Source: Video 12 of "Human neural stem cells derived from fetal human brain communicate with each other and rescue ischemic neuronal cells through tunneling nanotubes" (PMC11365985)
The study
The authors culture non-immortalized human neural stem cells (hNSCs) from fetal brain, alone or with differentiated human SH-SY5Y neuroblastoma cells (dSH-SY5Y, used as neuronal cells), and study how the cells communicate, including after an in-vitro model of ischemia and reperfusion.

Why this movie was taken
It is one of three live movies (Videos 11-13, cited with Fig. 7B) of a direct-contact co-culture. The dSH-SY5Y were deprived of oxygen and glucose (0.2% O2, 24 h), then returned to normal oxygen with healthy hNSCs. Red: MitoTracker, loaded into the hNSCs beforehand, marking mitochondria with membrane potential. Green: according to the figure legend, DiO, a membrane dye on the dSH-SY5Y. Grey appears to be phase contrast. One panel, widefield. The printed clock runs from 00:00 to 10:50 without units; the methods give 5-7 s per frame for mitochondrial imaging, which would suit min:s, but this is not confirmed. No scale is given.

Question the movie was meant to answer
Where is the red label relative to the green cells and to any thin processes between cells, and does this change over time?

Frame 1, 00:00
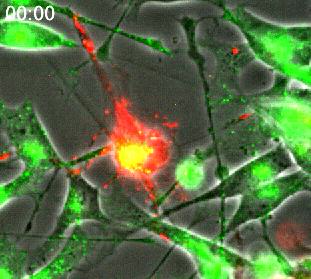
A neural stem cell with polarised mitochondria sits among neuron-like dSH-SY5Y cells that have been through oxygen-glucose deprivation and are back in normal oxygen. Mitochondria hold MitoTracker because respiration keeps their inner membrane charged; motors normally carry them along microtubules into cell processes. In other co-cultures, stem cells pass mitochondria to other cells through tunnelling nanotubes, vesicles or direct contacts (PMC11127344). The experiment asks whether anything similar happens here.

Contact is already established. The central cell, presumably the hNSC, is packed with MitoTracker and sends labelled extensions outward: a long one reaching a DiO-marked process, and shorter ones towards neighbouring DiO-positive cells. A compact DiO patch overlaps its brightest region, perhaps because a dSH-SY5Y body lies above or below it or because the cell took up dye; simple bleed-through is less likely, since equally bright MitoTracker beside the patch shows little DiO.

MitoTracker-positive bodies also lie well away from that cell. An elongated one sits along a thin process beside the large DiO-positive cell, a separate round one over the thin margin of that cell's neighbour, and another on the elongated DiO cell below the hNSC, just beyond its short downward branch. They could have been transferred earlier, lie in faint hNSC processes, or be dye that moved without mitochondria. Widefield overlap cannot show whether they are inside, and one frame cannot show movement.

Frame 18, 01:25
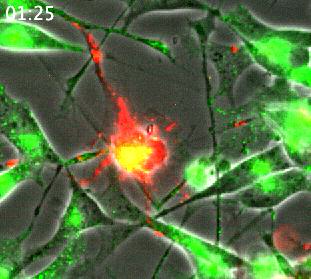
The hNSC is drawing itself in while both cell types remodel their contacts. Its scattered outer mitochondria thin out, its body becomes more compact, and its long process narrows to a straighter strand that looks pulled tight, probably by actomyosin contraction. The dSH-SY5Y cells are mobile too: one at the lower right gives up a broad attachment and rounds its margin. Remodelling this large suggests the clock reads hours:minutes rather than min:s.

MitoTracker-positive bodies redistribute but do not clearly cross between cells. In the long process most stay bunched near its far end, while one body at the tip comes to lie apart, along the DiO-marked process. On the left, the hNSC's labelled branch separates from the short DiO-marked process, where small labelled spots now appear; they could be inside it or in an overlying hNSC filament. Near the rounded dSH-SY5Y cell, scattered specks give way to a compact cluster. The elongated body beside the large DiO cell shifts slightly and looks beaded, with no sustained travel, so motor transport or carriage by the moving cell would both fit.

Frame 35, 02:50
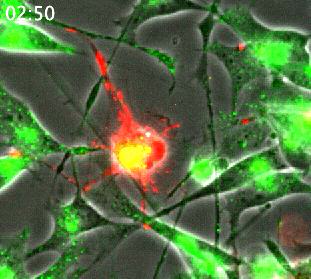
The hNSC keeps a thin, mitochondria-bearing connection toward the DiO-marked cells on its left while other contacts loosen. Its lower-left branch bends at the corner of a dSH-SY5Y cell and continues as a fine, beaded strand, resolved better as the adjacent DiO-marked process pulls away. Around 02:05 to 02:25 its beads reach almost to a larger labelled body at the edge of a further DiO cell. The strand resembles a thin cell process or nanotube, but its open continuity with another cell is not shown.

The short DiO-marked process above it slims, and its MitoTracker spots nearly vanish late in the interval, so they give no evidence of stable transfer. They may have sat in an overlying hNSC filament, moved, or lost membrane potential or focus.

In the long process, the main cluster shifts back toward the hNSC body, widening its gap from the small labelled body beside the distant DiO process. Dynein-driven transport or retraction of the whole process could do this. The left-behind body is a transfer candidate, though a faint strand still seems to link it to the hNSC.

Below the hNSC, the labelled body on the elongated DiO cell draws back toward the tip of the hNSC's downward branch, which favours a body tethered to the hNSC over one taken up by that cell.

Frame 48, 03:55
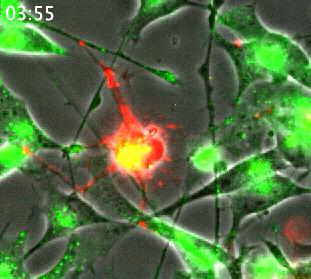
The hNSC keeps shortening its long process, and the far labelled body now looks like part of that process rather than cargo it left behind. As the main mitochondrial cluster retreats, the outer body follows by a similar distance, still on a thin strand and at the junction with the DiO-marked process, which also straightens. This weakens the transfer reading in my last note and favours pulling, probably by actomyosin, over mitochondria moving independently.

On the left, the fine strand now runs to the labelled body at a DiO cell's edge, which has shifted toward the hNSC, so it probably marks the strand's tip. The short DiO process withdraws from the hNSC and its end swells; a weak MitoTracker signal lies over that end from about 03:10, and a faint labelled thread still leads back to the hNSC, so the signal could be inside the process or in an hNSC filament touching it.

Beside the large DiO cell, the elongated body moves toward that cell's centre and, after about 03:35, appears as two dimmer spots. Mitochondrial fission, separation of two organelles, or partial depolarisation could explain this. It is the stronger transfer candidate, but its entry was never seen and widefield cannot place it inside.

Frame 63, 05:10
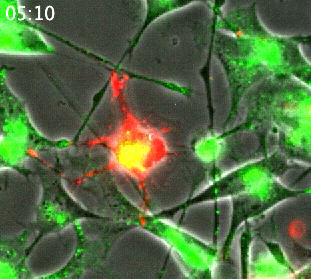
The hNSC has hauled the outermost labelled body of its long process back in. That body slid inward along the DiO-marked process and, by about 04:45, was no longer distinct from the main cluster, which now ends in a forked tip where two dSH-SY5Y processes cross. This argues further against transfer there.

Withdrawal is not uniform. From about 04:15, and most strongly by 04:55, MitoTracker-positive mitochondria extend into the hNSC's left-hand branch toward the swollen DiO-marked tip; motor transport or branch growth could carry them. The labelled spot over that tip brightens until 04:40, is gone from 04:45 to 05:00 and is back from 05:05, so it comes and goes like a body in a touching filament rather than a settled one. Below it, the fine strand develops a gap: the branch ends short, while the labelled body stays at the DiO cell's edge with a short tail. The strand may have snapped and left a fragment, or thinned below detection.

In the large dSH-SY5Y cell, the two spots move toward the bright central region and fade. Inward transport along its microtubules would fit, but so would carriage by the moving cell; fading may reflect depolarisation, degradation or defocus.

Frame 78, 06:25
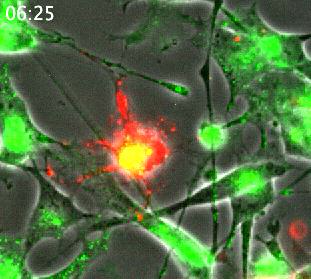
The hNSC now gives the clearest sign so far of cargo moving outward. A thin, faintly labelled thread joins it to the rounded dSH-SY5Y cell on its right until at least 05:50, and at 05:25 a small MitoTracker-positive body already lies in the gap, close to that cell, but does not stay. More bodies then leave the hNSC's margin: one lies in the gap at 06:00, one nearer the DiO cell at 06:10, and a spot sits on that cell's edge from 06:15 to 06:25. If this is one body, kinesin-driven transport or actin-based movement along a nanotube-like bridge could carry it, but a released vesicle would also fit, and entry is not shown.

Above, a dSH-SY5Y process loses its lower attachment, bulbs and recoils past the crossing, probably under its own tension. Labelled spots appear along the remaining DiO process, inside it or in an overlying hNSC filament.

On the left, the labelled body leaves the DiO cell's edge and moves toward the hNSC, with beads partly bridging the gap, weakening the reading of it as a stranded fragment. The left branch reaches out, then partly withdraws.

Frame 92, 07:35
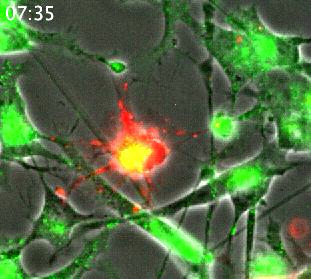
The hNSC keeps shuttling labelled bodies along its thin link to the rounded dSH-SY5Y cell, and the traffic runs both ways. The spot at that cell's edge backs into the gap by 06:35, so my one-way outward reading was too simple. A body nears the cell again at 06:50 to 07:00 and drops back by 07:05; by 07:35 beads line a faint strand reaching toward the cell. Meanwhile a MitoTracker spot appears within the rounded cell's outline, first at 07:30 near its middle and clearly at 07:35; before that its signal was no higher than earlier in the movie. This is the strongest transfer candidate yet, but no body was followed across the border, and an overlying hNSC filament tip would look the same.

The upper DiO process recoils abruptly between 07:10 and 07:25, bulbing near the hNSC's long process, probably as adhesion fails under tension. Labelled bodies then spread outward along that hNSC process.

On the left, the hNSC branch again extends almost to the separated body, favouring a thinned strand over a snapped one. Below, the body that began on the elongated DiO cell has been drawn to that cell's near margin by about 07:00, beside the hNSC's downward branch, which argues against stable uptake there.

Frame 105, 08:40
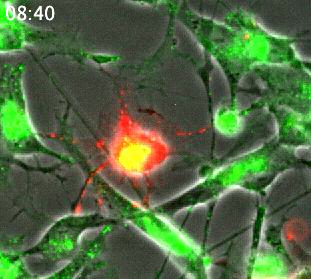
The hNSC pulls back the spot that was my strongest transfer candidate. The spot stays over the left part of the rounded dSH-SY5Y cell until 07:50, moves to the margin by 07:55, just outside it by 08:10 and farther out by 08:30. By 08:40 a beaded MitoTracker strand runs almost to that cell, but no spot is visible within it. This favours an hNSC filament tip lying over or pressing into the cell, with mitochondria shuttling along it, over stable delivery; brief entry cannot be excluded.

At lower left, the hNSC branch becomes visibly continuous with the supposedly separate body by 07:45, then straightens as the dSH-SY5Y cell withdraws its upper arm. The body is therefore the branch's tip, not a fragment; it stays at that cell's margin, probably held by adhesion under tension.

The dim body in the large DiO cell leaves view with that cell's bright region at about 07:50, so the cause of its earlier fading stays unknown. The separate round spot over the neighbouring DiO cell persists, and that cell's bright central region closes about half the distance to it. Movement of the cell under or around the spot explains this without transport of the spot; its origin remains unseen.

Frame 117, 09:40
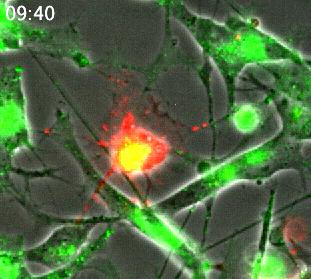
The hNSC loses its close approach to the rounded dSH-SY5Y cell without visibly delivering mitochondria. That cell moves away, trailing a thin thread, and no MitoTracker spot is seen inside it. The labelled beads stay behind beside a slender DiO-marked process and gather into two compact bodies. By 09:40 no labelled link joins them to the hNSC, so they could be a stranded fragment, but earlier apparent gaps on the left proved misleading.

The hNSC's long upper process stops pulling in and fans out from about 09:10, scattering mitochondria outward. Actin-driven spreading, with organelles following on microtubules, would explain this. At lower left, its branch dims and kinks while the tip remains on the withdrawing dSH-SY5Y arm; mitochondria may be returning, or the branch is defocusing.

Over the DiO cell next to the large one, the round MitoTracker spot shifts roughly together with that cell's bright central region. This favours carriage by that cell, but a spot attached to its surface would move likewise.

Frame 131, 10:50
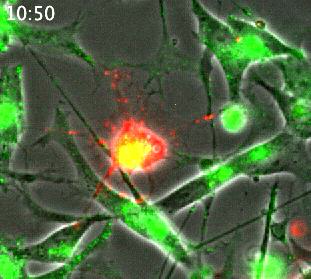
The hNSC again pushes a mitochondria-bearing filament toward the rounded dSH-SY5Y cell, so the beads beside the slender DiO process were probably not a stranded fragment. They stretch into a row, with faint beads leading back to the hNSC by 10:05. The front body then reaches the slender process and by 10:40 crosses its line, as the rounded cell itself moves closer. Motor transport in a growing or persistent filament would fit, but no MitoTracker spot is seen inside that cell.

The hNSC's upper process gathers mitochondria at its outer end, near the tip of an advancing DiO process. Its left branch instead draws a labelled body inward, leaving a faint tail. The lower-left branch dims short of its tip, still on the dSH-SY5Y cell.

Over the DiO cell next to the large one, the round MitoTracker spot stays near the bright central region. It remains a transfer candidate of unseen origin; the movie ends with mitochondria at contacts and in connecting processes, but no demonstrated crossing.

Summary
The central cell, presumably an hNSC, keeps its mitochondria polarised enough to hold MitoTracker while it remodels its contacts with mobile dSH-SY5Y cells. The rounded dSH-SY5Y cell moves about three to four of its own diameters during the movie, which fits a clock in hours:minutes better than min:s, though this is unconfirmed.

From 00:00 to about 05:10, the hNSC shortens its long upper process, and the outer mitochondria follow, probably through actomyosin pulling and transport toward the body. The lower-left branch becomes a fine strand that looks broken at 05:10. By 07:45 it is clearly continuous, with its tip held at a dSH-SY5Y cell.

From about 05:25, mitochondria-like bodies approach and leave a rounded dSH-SY5Y cell along a thin link. A spot lies over that cell from 07:30 to 07:50 but is back outside by about 08:10. From 09:10, the upper process fans out and mitochondria spread along it. By 10:50, beads again reach the slender DiO-marked process beside the rounded cell, so exploration and withdrawal continue without visible stable delivery there.

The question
The movie answers this partly. Most MitoTracker stays in the central hNSC and its branches, with beads in thin strands and at contacts with DiO-marked cells. This distribution changes: the upper process retracts (00:00 to 06:25), the right-hand link extends (08:40, 10:50), and the candidate at 07:35 is pulled back. A body that starts on the elongated DiO cell below the hNSC is likewise drawn to that cell's near margin by about 07:00, and spots over a short DiO process on the left come and go until about 05:20.

Two further bodies lie over separate DiO cells from the start. The elongated one moves toward the large cell's bright centre, becomes two dimmer spots after 03:35 and leaves view with that region at about 07:50. The round one persists over the neighbouring cell, whose bright centre moves up beside it. Neither origin was seen, and widefield cannot place them inside cells. MitoTracker signal can also pass between co-cultured cells without mitochondria (PMC10917768, PMC13030966). Transfer is neither demonstrated nor excluded.

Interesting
1. The compact DiO patch at the hNSC's centre persists from 00:00 to 10:50, nearly constant in size, while neighbours move. An overlying dSH-SY5Y cell therefore seems less likely than dye uptake, engulfed membrane or even mistaken cell identity; simple bleed-through is unlikely because equally bright MitoTracker beside it shows little DiO. I am confident that it persists, not of its cause. Single-dye controls, human neural lineage markers and confocal sections would test this.

2. The right-hand filament ends near the rounded dSH-SY5Y cell at 08:40 and 10:50, although that cell has moved. The hNSC might follow a stress signal, or adhesion might simply guide or tow the filament. Confidence in targeting is low. Death reporters, membrane-labelled hNSCs and comparison with unstressed cells would help.

3. A round MitoTracker-positive body without obvious DiO stays at the lower right throughout and often looks ring-like. It could be a rounded hNSC, a large shed fragment or an out-of-focus cell. I am sure that it persists, not what it is. A nuclear stain, a genetically encoded mitochondrial tag and z-stacks could identify it.

